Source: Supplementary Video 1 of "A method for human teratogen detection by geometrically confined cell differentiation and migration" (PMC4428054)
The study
The authors grow human pluripotent stem cells as colonies of fixed shape and size, induce them to become mesoendoderm, and test whether such colonies can be used to detect drugs that harm embryonic development.

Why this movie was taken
It is the untreated (no drug) control. Cells were seeded on a circular Matrigel island 1 mm across; the surrounding surface was passivated with Pluronic to limit outgrowth. About 24 h after seeding, they were switched to medium with Activin A, BMP4 and FGF2, and imaging began at that switch. Single panel, phase contrast, 10X objective, no fluorescent marker; about one quarter of one colony is in view, with bare substrate outside it. The exact line is not stated for this movie (the paper uses H9, H1 and IMR90 iPS cells). One image every 20 min for 3 days, played at 20 fps; clock in hours at top right. Scale bar 100 µm.

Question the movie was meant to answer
What do the cells in different parts of the confined colony do during three days of induction, and when?

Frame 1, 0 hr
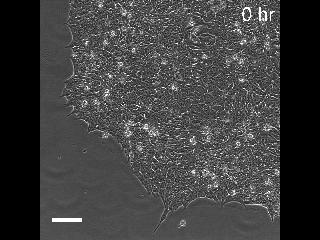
Human pluripotent stem cells form a cohesive epithelial sheet: E-cadherin junctions join neighbours, integrins grip the Matrigel island, and actomyosin carries tension across the colony. Activin A, through SMAD2/3, and BMP4, through SMAD1/5, with FGF2 supporting, push such cells toward mesoendoderm, a step resembling the primitive streak, where cells loosen junctions and become migratory. In other confined colonies, rim cells often respond differently from central ones, because of uneven tension, receptor access and secreted inhibitors. The movie tests whether position matters here when every cell gets the same medium.

At the switch, the colony is still a confluent, tightly packed sheet, with fine, fairly even texture from rim to interior and no thickened band or ridge. Its boundary bows inward in smooth arcs between pointed attachments, the shape expected of a contractile edge pulled taut between adhesions, probably by actin cables. One narrow process reaches outward from a corner, but otherwise the passivated surface is almost bare, so confinement is holding. Scattered rounded, bright cells are probably dividing or dying; phase contrast in one frame cannot separate these, nor report fate. Any regional difference in behaviour has yet to appear.

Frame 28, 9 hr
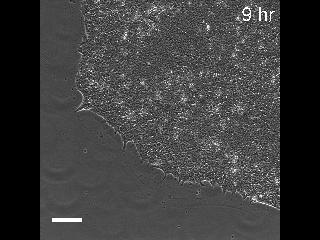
The colony compacts instead of spreading, and nearly all of this happens in the first six hours: its rim pulls in by roughly 50 µm on average, more at the corner, and hardly moves between 6 and 9 hr. The corner process is withdrawn by 3 hr, while one pointed attachment on the flank holds from 3 hr onward, so the sheet is releasing weak anchors and pulling against strong ones. Cells well inside also drift inward at about 4 µm/hr, so the whole sheet shortens, not just its border. Taut arcs between anchors fit actomyosin tension outcompeting rim adhesion. Activin/BMP is probably not needed for this: an uninduced colony in the same study shrinks at least as much over the same hours. The medium change or settling after seeding are likelier triggers.

Inside, elongated cell outlines give way to a finer, granular texture, probably from tighter, taller packing, though a focus shift could contribute. Distinct rounded cells become scarce by 4 hr, and diffuse bright patches appear by 9 hr, perhaps local crowding. No cells stream out and no rim ridge has formed, so there is no visible sign of mesoendoderm migration yet.

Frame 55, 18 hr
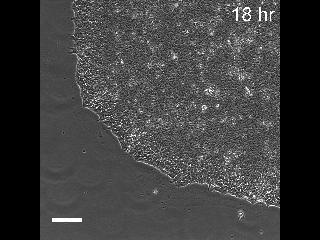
The colony stops shrinking and rebuilds its edge, so contraction and rim adhesion now roughly balance. The lower rim stays close to its 9 hr position and the upper flank advances slightly. The long-held flank anchor shortens by 12-13 hr, and the edge beside it then draws in by about 40 µm, as expected when a point under tension lets go. Many small retraction points disappear too, leaving smoother, longer arcs. Anchors therefore turn over rather than staying fixed, and contraction was a transient phase.

A rim-interior difference emerges from about 12 hr and is clear by 18 hr: cells in a band roughly 100 µm deep look coarser and more contrasted than the finely granular interior. Rim cells are probably rounding up, piling or loosening junctions. An uninduced colony shows only a weaker difference at 18 hr, so part of it may be a general edge effect and part an early response to Activin/BMP; phase contrast cannot show fate. Inside, bright clusters come and go, with a few distinct rounded cells at 18 hr, dividing or dying. Rounded bodies lie outside the rim, perhaps shed cells; no cells are seen migrating out.

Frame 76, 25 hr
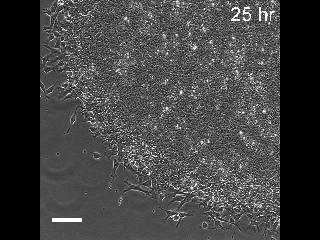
Rim cells now leave the epithelium and migrate outward individually, while interior cells stay packed. The taut edge held until about 19 hr and broke into small scallops and protrusions by 20-21 hr; the first branched and spindle-shaped cells reach out from the upper flank and lie off the lower rim at about 22 hr, and many more follow by 24 hr. By 25 hr some lie roughly 100 µm beyond the 18 hr edge, most on the upper flank and lower rim, and fewest along the stretch between. Loss of the smooth arcs suggests the edge tension has given way to local protrusion.

This looks like an epithelial-to-mesenchymal transition. Activin/BMP probably drives it, because an uninduced colony in the same study still has a closed, taut edge at 25 hr. SNAI factors lowering E-cadherin and Rac-driven actin powering the protrusions are likely agents, but none is labelled. Simple sheet spreading would not scatter single cells. The coarse rim band of 18 hr therefore probably was cells loosening. Early migrants may reuse Matrigel exposed by the earlier contraction, but the farthest have probably reached the passivated surface. Interior bright spots still come and go, without visible dispersal.

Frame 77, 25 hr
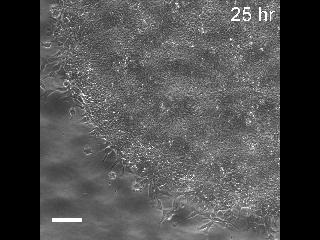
A few migrants round up within about 20 minutes, while the colony and most of its elongated rim cells hold their places. The spindle-shaped cell off the flank and a branched cell just beyond the lower rim have lost their processes and are now compact, and another rounded cell sits off the middle stretch of the rim. Along the lower rim, other cells keep their branches and long processes, so the dispersing front as a whole has not retracted.

Several cells rounding together, at the moment when shading clouds the background, suggests a brief disturbance such as a medium exchange, in which cooling or flow loosens weakly attached cells. Rounding for division is another possibility for single cells. The shading also lowers contrast across the whole view, which makes the outer fringe and the interior bright spots look sparser, so neither can be read as cell loss. Nothing here suggests that the apparent EMT is reversing.

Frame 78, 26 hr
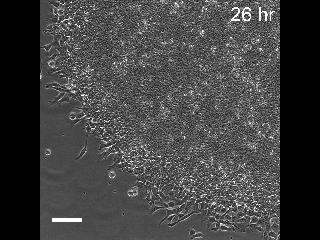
Dispersal continues across the rim, so the rounding of 25 hr affected only a few cells and did not halt the front. Elongated and branched cells fan out from the upper flank and lower rim, with a small group lying beyond the lower edge. Off the flank, a spindle now trails a process toward the colony; it has probably re-extended from a compact cell nearby. This fits Rac-driven actin protrusion and integrin adhesion in cells already released from the sheet, rather than a new round of fate change.

The cells that rounded up have not yet all re-spread. The former flank spindle and the cell off the middle of the rim are still compact, almost where they were 20 minutes earlier. The former branched cell now resembles a doublet, so it may have rounded in order to divide, although two touching cells would look the same. The background is clear again and interior bright clusters are visible. The coarse, loosened-looking band persists along the rim, most clearly at the lower edge, while the interior stays packed.

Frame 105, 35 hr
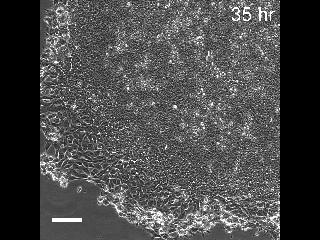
The migrants stop dispersing and join up again at a shared outer limit, where cells then pile into a thick rim. Scattering peaks around 27 hr, when isolated spindles lie beyond the flank. By 29 hr, long processes bridge neighbours, and by 30-32 hr followers and probably some divisions have filled most of the spaces. The flank edge has moved out roughly 100-150 µm, and smooth arcs return, implying restored contacts and edge tension.

From 32 hr the boundary hardly advances, but bright, rounded cells crowd along it, especially by 34-35 hr. Outward movement meeting poor adhesion would heap cells up this way, though some may be dying. My suggestion that the farthest migrants had reached passivated surface is now doubtful: they may have been refilling the Matrigel island.

Behind the ridge lies a looser band of distinctly outlined cells, while the interior stays packed. In other confined colonies, mesoendoderm markers can form peripheral rings; this ridge could correspond, but fate remains unlabelled.

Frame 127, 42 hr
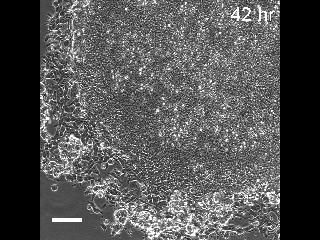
The rim cells now pull one another into dense clumps and tear the looser band between them, so their mutual adhesion and contractility probably exceed their grip on the substrate. From 36-37 hr the ridge gathers into separate mounds and small gaps open behind it. By 39-40 hr the gaps widen, and taut strands span bare substrate at the corner. By 41 hr those strands are gone and the neighbouring ridge has recoiled about 50 µm, leaving a notch that loosely joined cells largely refill by 42 hr. Rounded cells come off outside, perhaps dying or simply detached.

The lower rim thickens to more than 150 µm, with holes in it, while the interior stays packed. By 42 hr a sharp line separates the two along the upper flank, as if rim and interior cells now differ in adhesion or tension. The regrouping I described at 35 hr was therefore temporary, and its ridge probably reflected active clumping as well as crowding. Fate remains unlabelled.

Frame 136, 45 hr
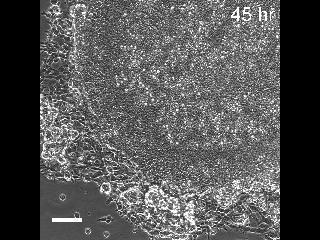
The rim cells keep clumping but also repair the torn corner, while the border between rim and interior lengthens. The corner clump fuses with its neighbour by 43 hr, then shifts toward the flank by 44 hr. Elongated, loosely joined cells fill the small gaps it leaves, and by 44-45 hr many lie stretched between the clumps. Pulling from both sides could align them this way. The ragged corner edge loses cells around 43-44 hr and becomes a smoother arc, suggesting restored contacts and tension.

Shed cells sit singly or in small groups on bare substrate. Most are rounded by 45 hr, although one is elongated, consistent with poor adhesion there; death is also possible.

The sharp flank line of 42 hr persists and by 44 hr continues obliquely past the corner, strengthening the idea that two populations are separating through different adhesion or tension. It could instead be a step in tissue height. The interior remains packed, and fate is still unlabelled.

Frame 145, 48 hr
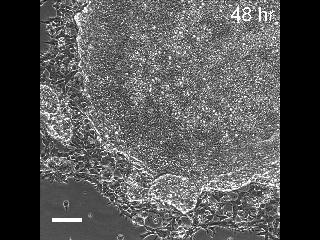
The border between rim and interior becomes nearly continuous and starts to travel inward, while the rim itself sorts into compact clumps and a looser cell layer. The line on the flank and corner sharpens, and from 47 hr it extends along the lower rim, where the interior ends in smooth lobes by 48 hr. On the flank it moves about 35 µm toward the colony centre in these three hours, and the packed cells behind it drift inward too, most strongly near the lower rim. At about 48 hr a faint arc also appears deeper in the lower interior, at the side away from the corner, perhaps the front of tissue pushing inward or a first fold. Smooth borders fit differences in adhesion or cortical tension, perhaps through cadherins and actomyosin, though a height step could contribute.

The lower mound condenses into a smooth, finely granular mass against the interior, while the flank clump rounds up and shifts away from the corner. Loosely joined cells occupy the space they leave; a thinly covered patch at the corner at 46 hr is largely filled by 47 hr. Cohesive cells are gathering while motile ones spread around them. The outer corner edge holds, bristling with short protrusions, and most shed cells visible at 45 hr are gone, consistent with weak attachment. Fate remains unlabelled.

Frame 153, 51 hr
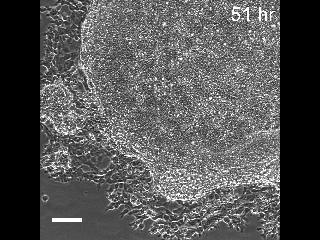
The lower mound coalesces with the interior as packed tissue keeps moving toward the colony centre, so the main divide now lies between cohesive tissue and loose rim cells. The mound's inner border fades around 49 hr and is largely gone by 50 hr. By 51 hr the two share one smooth outer contour, and the mound's tip has drawn in about 30-40 µm. Such fusion and rounding suggest compatible adhesion, perhaps shared cadherins, with cortical tension smoothing the joint edge; overlap in height could also hide a remaining border.

Deeper in the lower interior, the faint arc of 48 hr lengthens and creeps inward by several µm per hour, so a second, inner boundary is advancing ahead of the mound. It could be the leading edge of rim-derived tissue moving over or under the interior, or a fold made by compression.

The flank clump stays distinct but moves closer to the interior. Aligned cells span between them at 49-50 hr, perhaps pulling them together. Loose cells remain motile: a corner gap crossed by a taut strand at 50 hr is refilled by 51 hr, while protrusions roughen the outer edge. Thinly covered patches persist on the flank and corner. Fate remains unlabelled.

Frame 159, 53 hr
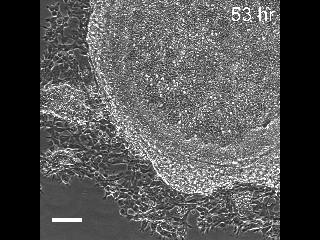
Cohesive tissue moves toward the colony centre while the loose cells stay behind, but it does not contract as one body: the inward speed falls from roughly 10 µm/hr or more in its outer part to about 2-4 µm/hr or less toward the centre. Tissue must therefore be piling up in between. The flank and lower tip draw in by roughly 25 µm, the oblique side near the corner by up to about 40 µm, and the dent between flank and mound straightens. The outer limit of the loose layer hardly shifts, and its cells fill the ground given up, including the thin patch near the corner.

Two boundaries mark the pile-up. A crease parallel to the lower edge sharpens from 52 hr, and the deeper inner arc now spans the lower interior, notched in places by 53 hr. Compression may be buckling the tissue, or a rim-derived layer may be advancing over or under the interior. In mouse micropatterned colonies, a perimeter ridge later lies nearer the centre and mesenchymal cells appear beneath the epithelium (PMC5807051); depth is not visible here.

The flank clump stretches toward the mass, joined by bridging cells and bounded below by a taut arc. A small granular cluster also forms in the lower loose layer, so clumping there continues. Fate remains unlabelled.

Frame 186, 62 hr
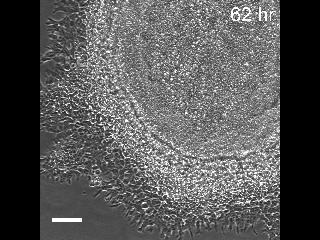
The cohesive mass now moves both ways: its outer part loosens and spreads, while tissue deeper inside keeps advancing toward the colony centre. The flank clump joins the mass by 56 hr, while taut arcs still bound it. From 59 hr those arcs fade, and by 61-62 hr the clump has become a field of coarse, separately outlined cells. The mass's smooth contour frays over the same hours, and its dense edge spreads outward by roughly 50 µm. This resembles wetting of a substrate: cortical tension and cell-cell adhesion probably weaken relative to substrate grip, perhaps as a second EMT-like phase. Proliferation could also contribute to the crowding.

The crease extends up the flank by 58 hr, where it moves about 60 µm inward over the interval, and it now separates fine texture from a coarse band roughly 100-150 µm wide. On the flank it continues the path of the earlier border between rim and interior, so cells that began outside may now form that band. The deeper inner arc, notched in places, also advances about 35 µm until 59-60 hr and then fades, leaving a faint trace by 62 hr; lost contrast does not show that the boundary has gone.

The loose layer fills in, but its outer limit hardly advances despite many radial protrusions, suggesting that confinement still holds. Fate remains unlabelled.

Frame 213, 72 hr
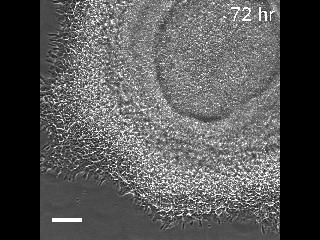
A smooth-edged central disc becomes sharply outlined as tissue around it presses inward, forming a broad, layered ring. Its edge is probably not a new division: it returns at 63-65 hr in line with the inner arc that had been advancing through the lower interior before it faded, then sharpens by 67 hr and is nearly continuous across the visible quarter by 69 hr. From 66 to 72 hr the lower edge moves inward about 45 µm, near 8 µm/hr, while the flank edge shifts only about 15 µm. Ring tissue just outside the lower edge moves in at roughly 7-10 µm/hr, tissue just inside more slowly, and the disc's middle hardly at all. Cells therefore converge on the border and probably thicken there, or pass over or under it, making the steep edge that darkens the outline. A contracting, cohesive centre could add to this but does not explain the faster ring.

The older crease breaks into several weaker folds, still traceable below the disc and drifting inward.

Coarse, crowded cells fill most of the loose layer, through spreading, division or both, and the lower outer edge withdraws roughly 30-50 µm despite persistent radial protrusions. Confinement thus holds, leaving motile cells outside and a compact centre. In related human colonies, rim cells become Brachyury-positive and migrate inward into a ring by day 3 (PMC5561212); fate is unlabelled here.

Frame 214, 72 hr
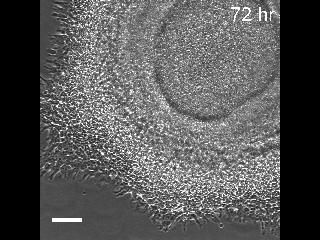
The colony keeps its final arrangement over the last 20 minutes: a compact central disc, a layered ring and an outer belt of motile cells. The disc's dark outline stays smooth and its lower and flank edges show no clear shift. That does not mean the inward movement has stopped, because at the earlier pace of about 8 µm/hr the edge would move less than 3 µm in this time. The layered fold below the disc looks somewhat more distinct on the side away from the corner, perhaps only through a focus change.

The rim cells are still active. Processes along the lower edge outline a short arc running from a pointed attachment, probably local contractile tension between adhesions, while small rounded bodies lie just outside, perhaps shed cells or debris. The outer limit does not advance, so protrusion still gains no lasting ground on the passivated surface. Motility is clearest in single cells at the periphery, while ring cells had until now been moving inward as a coherent tissue. Both are compatible with a mesoendoderm ring, but fate remains unlabelled.

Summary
A cohesive pluripotent epithelium broke its symmetry from the rim inward, through changing balances of cell-cell adhesion, contractility and substrate grip. The uniform sheet contracted by about 50 µm, mostly in the first 6 hr, then stabilised. A coarser rim band emerged from 12 to 18 hr, and from 22 hr its cells left as spindle-shaped and branched migrants, as in an epithelial-to-mesenchymal transition. By 30-32 hr they had rejoined at a new outer limit, where cells heaped into a ridge, which gathered into clumps and tore from 36 to 42 hr. From about 45 hr the movement turned inward: the rim-interior border advanced, clumped tissue joined the packed mass by 51-56 hr, and a deeper arc appeared at 48 hr and moved toward the centre. From 56 to 62 hr the outer part loosened and spread again while the inner tissue kept advancing. After fading briefly, the arc probably became the edge of a smooth central disc by 69 hr, enclosed at 72 hr by a layered ring and a crowded, protrusive belt. Activin/BMP4 probably drove the events after 20 hr; signalling, tension and fate were unlabelled.

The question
The movie answers the question partly. Rim cells change first: they leave the sheet at 22-27 hr (25 hr frame), pile up and clump by 42 hr, and then part into a loose, motile belt and tissue that moves inward. Cells near the centre stay packed and hardly move, while the boundary around them closes in from 48 to 72 hr. Position therefore goes with different behaviour under one medium; the 53 and 72 hr frames show this most clearly. An uninduced colony in the same study contracts early too, but keeps a closed edge and forms no belt, ring or disc in 72 hr, so contraction does not need induction and the later steps probably do. A Penicillin G-treated colony repeats the sequence of outgrowth, inward front and disc. In related human colonies, rim cells become Brachyury-positive and migrate inward into a ring by day 3 (PMC5561212), which fits. The movie cannot show which cells became mesoendoderm, whether cells moved beneath others, or whether confinement caused the pattern, since there is no unconfined comparison.

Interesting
1. Along the lower side and corner, cells finally settle roughly 40-170 µm beyond their 0 hr edge, then stop. They may be refilling an island the colony had incompletely covered, or invading passivated surface until grip fails. The overshoot is clear; its cause is not. Fluorescent Matrigel would show the true island border.

2. Cohesive tissue compacts at 42-53 hr, then spreads from its outer part at 56-62 hr while its inner part still moves inward. This resembles dewetting followed by wetting, perhaps as cadherin adhesion or actomyosin tension falls in the outer cells. I am confident of the opposed movements, less so of the mechanism. E-cadherin and myosin reporters, traction maps and timed blebbistatin would test it.

3. The late disc, about 400 µm wide, is probably what remains inside an arc that had been advancing since about 48 hr. The arc could be the front of a rim-derived layer moving over or under the interior, as suggested for mesenchymal cells in mouse colonies (PMC5807051), or a fold where converging tissue thickens. The inward advance is clear; the depth and identity of the cells are not. Confocal sections, mosaic-label tracking and staining for Brachyury, SOX17 and SOX2 would distinguish these.

